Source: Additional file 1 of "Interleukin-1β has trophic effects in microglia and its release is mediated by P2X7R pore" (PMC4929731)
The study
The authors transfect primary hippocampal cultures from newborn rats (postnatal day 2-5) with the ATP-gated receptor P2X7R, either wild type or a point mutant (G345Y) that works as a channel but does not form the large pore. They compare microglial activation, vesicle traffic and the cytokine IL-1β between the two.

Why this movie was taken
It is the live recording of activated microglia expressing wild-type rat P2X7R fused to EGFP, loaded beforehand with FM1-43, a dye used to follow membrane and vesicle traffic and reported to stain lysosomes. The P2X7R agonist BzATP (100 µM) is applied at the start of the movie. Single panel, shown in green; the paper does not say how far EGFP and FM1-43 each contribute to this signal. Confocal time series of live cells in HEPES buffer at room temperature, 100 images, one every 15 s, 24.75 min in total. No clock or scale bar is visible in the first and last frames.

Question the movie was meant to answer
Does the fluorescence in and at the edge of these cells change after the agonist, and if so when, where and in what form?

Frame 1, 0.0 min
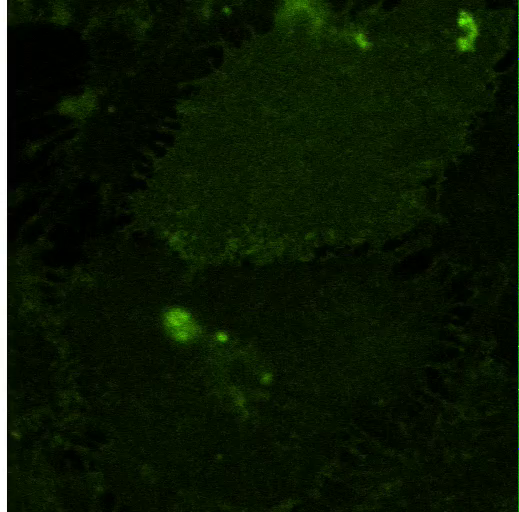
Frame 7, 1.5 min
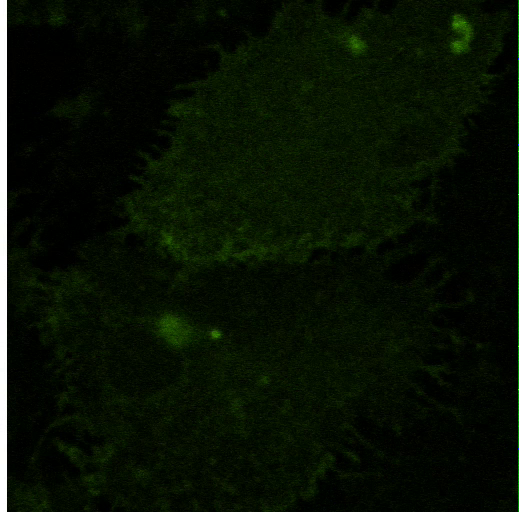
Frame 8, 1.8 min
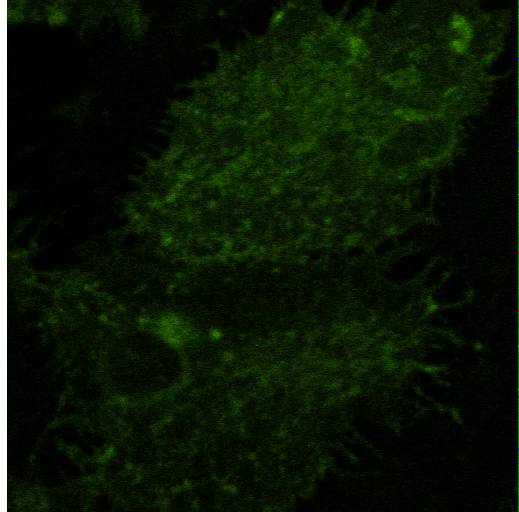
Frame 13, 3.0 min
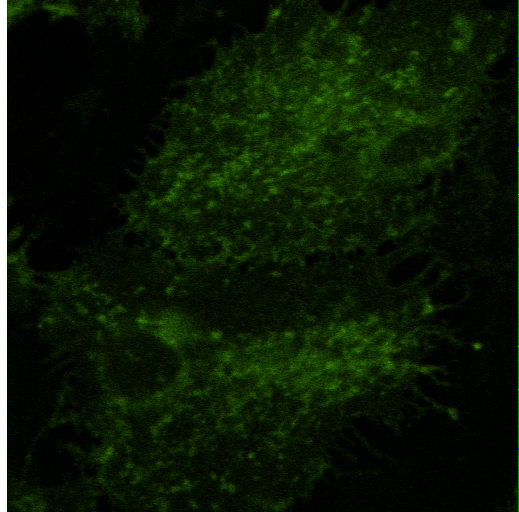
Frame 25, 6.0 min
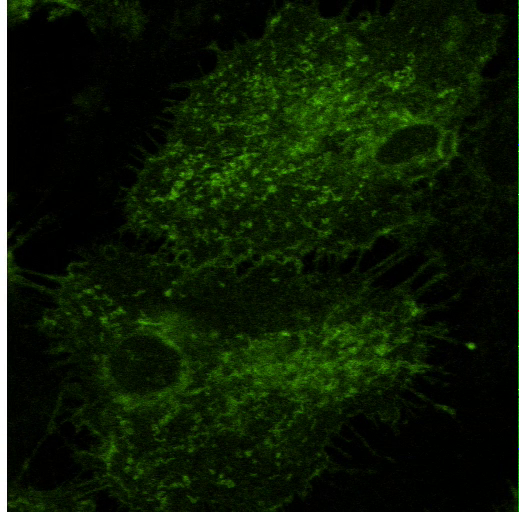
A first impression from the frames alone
Internal membranes become visible within one 15 s interval, after a 1.5 min delay. Seen: until 1.5 min the upper cell is an almost featureless sheet. At 1.8 min it is mottled, with a dark nucleus, and the lower cell gains similar spots and strands. Some faint neighbours keep fading. Known: P2X7R gates in seconds or less, and FM1-43 can enter cells through some large cation-permeable channels. Inference: agonist may have arrived only at about 1.5 min, and dye then entered through open receptors and lit membranes already in place, without endocytosis. The rival reading is a jump in focal plane from the ventral membrane into the cytoplasm, since the field moved and compact bodies dimmed one frame earlier. The continued rise over minutes and the different onsets of cells argue against focus as the whole cause, but not against its share in this step.

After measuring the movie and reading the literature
Cell interiors light up just after field jolt
In one movie, about 1.5 minutes in, the field jolts and defocuses, and in the next 15-second frame the insides of two large cells (and the visible edge of a third) become about 70% or more brighter, which is best read as the drug arriving then and real staining of internal membranes plus some focus change, although the way the dye got in is untested.

What cannot be settled here comes first. There is no second movie, z-stack, separate dye channel or vehicle control, and the one test that might have excluded focus as the cause, a late return to the starting plane, failed: only 1 of 4 bright bodies regained its early shape and the ventral fringe did not.

What is seen is clear. In 2 of 2 large cells, and the edge of a third, a flat sheet becomes mottled between frames 7 and 8. Brightness rises 74% and 67%, 96 of 97 tiles brighten, and the later texture goes from 0.14 to 0.69 of its final amplitude in the upper cell. It is not complete in that interval: the lower cell has made only about half its early rise, and both brighten until about 14 min.

One frame earlier the field makes its only lateral jump, and 4 of 4 compact bodies lose 28-43% of their contrast. From frame 7 to 8 they lose only 1-10% more, while the cells light up. So most of the defocus precedes the brightening, and I give 0.7 to a real rise being the larger part of the step. Against this, the fringe and one body still change shape at frame 8, 3 of 5 faint areas still dim, and 2 of 5 rise slightly. Focus very probably contributes, and at 0.3 it is the main cause.

The simplest account of timing is that agonist was pipetted in at about 1.5 min and jolted the dish. The legend says it was given at the start, but the text has the response within 15 s, and in Fig. 5b the wild-type traces rise at once and stop about a minute early, while two mutant traces step near 1.6 min (by eye). I infer trimmed baselines. The 'delay' is then not biology.

The mechanism is untested. The authors read surface exocytosis. Staining through the cytoplasm and round the nucleus fits dye entry better, and FM1-43 is known to enter through open cation channels without endocytosis (PMC1779769). Yet the bath dye had been washed off, and EGFP shares the channel, with the EGFP panel of Fig. 4a brightening too.

Verdict: the observation holds in these cells; agonist arrival near 1.5 min is likely; dye permeation is a possible new case of a known kind, at 0.28. The rise itself is already plotted in the paper; the order of jolt and brightening, and its bearing on the exocytosis reading, was not found there.

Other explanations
1. Focus jump as the main cause of the f7-f8 step: for, lateral jump, body blur, fringe and upper-left body still changing shape at f8, 3 of 5 faint areas still dimming, before- and after-patterns correlate only 0.25-0.45, late return to starting plane not shown. Against, body contrast nearly flat at f7-f8 in 4 of 4, rise continues for minutes. 0.3 as main cause; about 0.85 as a contributor.
Shares of the real part of the rise (all untested):
2. Exocytosis at the surface (authors): for, G345Y and oxATP traces do not double (Fig. 5b, c). Against, signal is throughout the cytoplasm and round the nucleus. About 0.15.
3. Fast endocytosis of surface dye: against, whole-cell pattern within 15-30 s at room temperature. About 0.1.
4. EGFP change or movement: for, single channel, and the EGFP panel of Fig. 4a also brightens by 1 min. Against, nothing decisive. About 0.2.
5. Lipid scrambling downstream of P2X7R helping dye bind or cross: P2X7-TMEM16F coupling contributes about 40% of YO-PRO-1 uptake in HEK cells (PMC8234106); in PMC6345885 FM4-64 binding after ionomycin was reversible and not internal. Counted within the entry reading (0.4); remainder unassigned.
6. Display scaling or file artefact: no saturation, some areas fall while cells rise. Below 0.03.

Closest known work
Nearest opened (passages): PMC1779769. FM1-43 permeates mechanosensitive channels of sensory neurons and labels cytoplasm, also without calcium, so not by endocytosis; it cites Meyers et al. 2003 for FM1-43 permeating TRPV1 and P2X2. Same principle; differs in channel, cell type and dye in the bath. Left as new: the candidate channel P2X7R in microglia with preloaded, washed dye, and the one-frame order of jolt then brightening in this movie.
PMC4929731 (source, opened): the rise itself, called exocytosis.
PMC10601989 (opened, passages): cites Meyers 2003 for agonist-dependent entry through P2X2 and TRPV1. Meyers 2003 not opened.
PMC9861983 (opened, passages): Piezo1 agonist gives intracellular FM1-43 labelling in neurons and glia.
PMC8234106 (opened, passages): rat P2X7 in HEK cells, BzATP-induced YO-PRO-1 uptake, partly via TMEM16F; no FM1-43 match.
PMC10341454 (opened, passages): review of P2X7 dye entry routes; no FM1-43 match.
PMC6247771 (opened, passages): P2X7-dependent YO-PRO-1 and ethidium uptake in human microglia; no FM1-43 match seen.
PMC6345885 (opened, passages): FM4-64 binding rises within 20 s of ionomycin, reversible, not internal.
PMC13696883 searched, no match. PMC5624784 abstract only.

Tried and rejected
Late-refocus argument rejected after the shape test: contrast returned in the upper-right body but shape did not, 1 of 4 bodies regained shape, fringe did not.
First shift estimate was locked by the bright left border; redone on the cropped field.
Exponential onset fits poorly constrained in the lower cell, not used.
Scan-line timing within frame 8 gave no simple wavefront.
Upper-cell footprint overlap 0.979 at f6-f7 and 0.970 at f7-f8 does not separate the two steps and, if anything, changes slightly more at the second.
Small-body contrast is noisy before the jump (31% SD), so its -42% is weak alone.

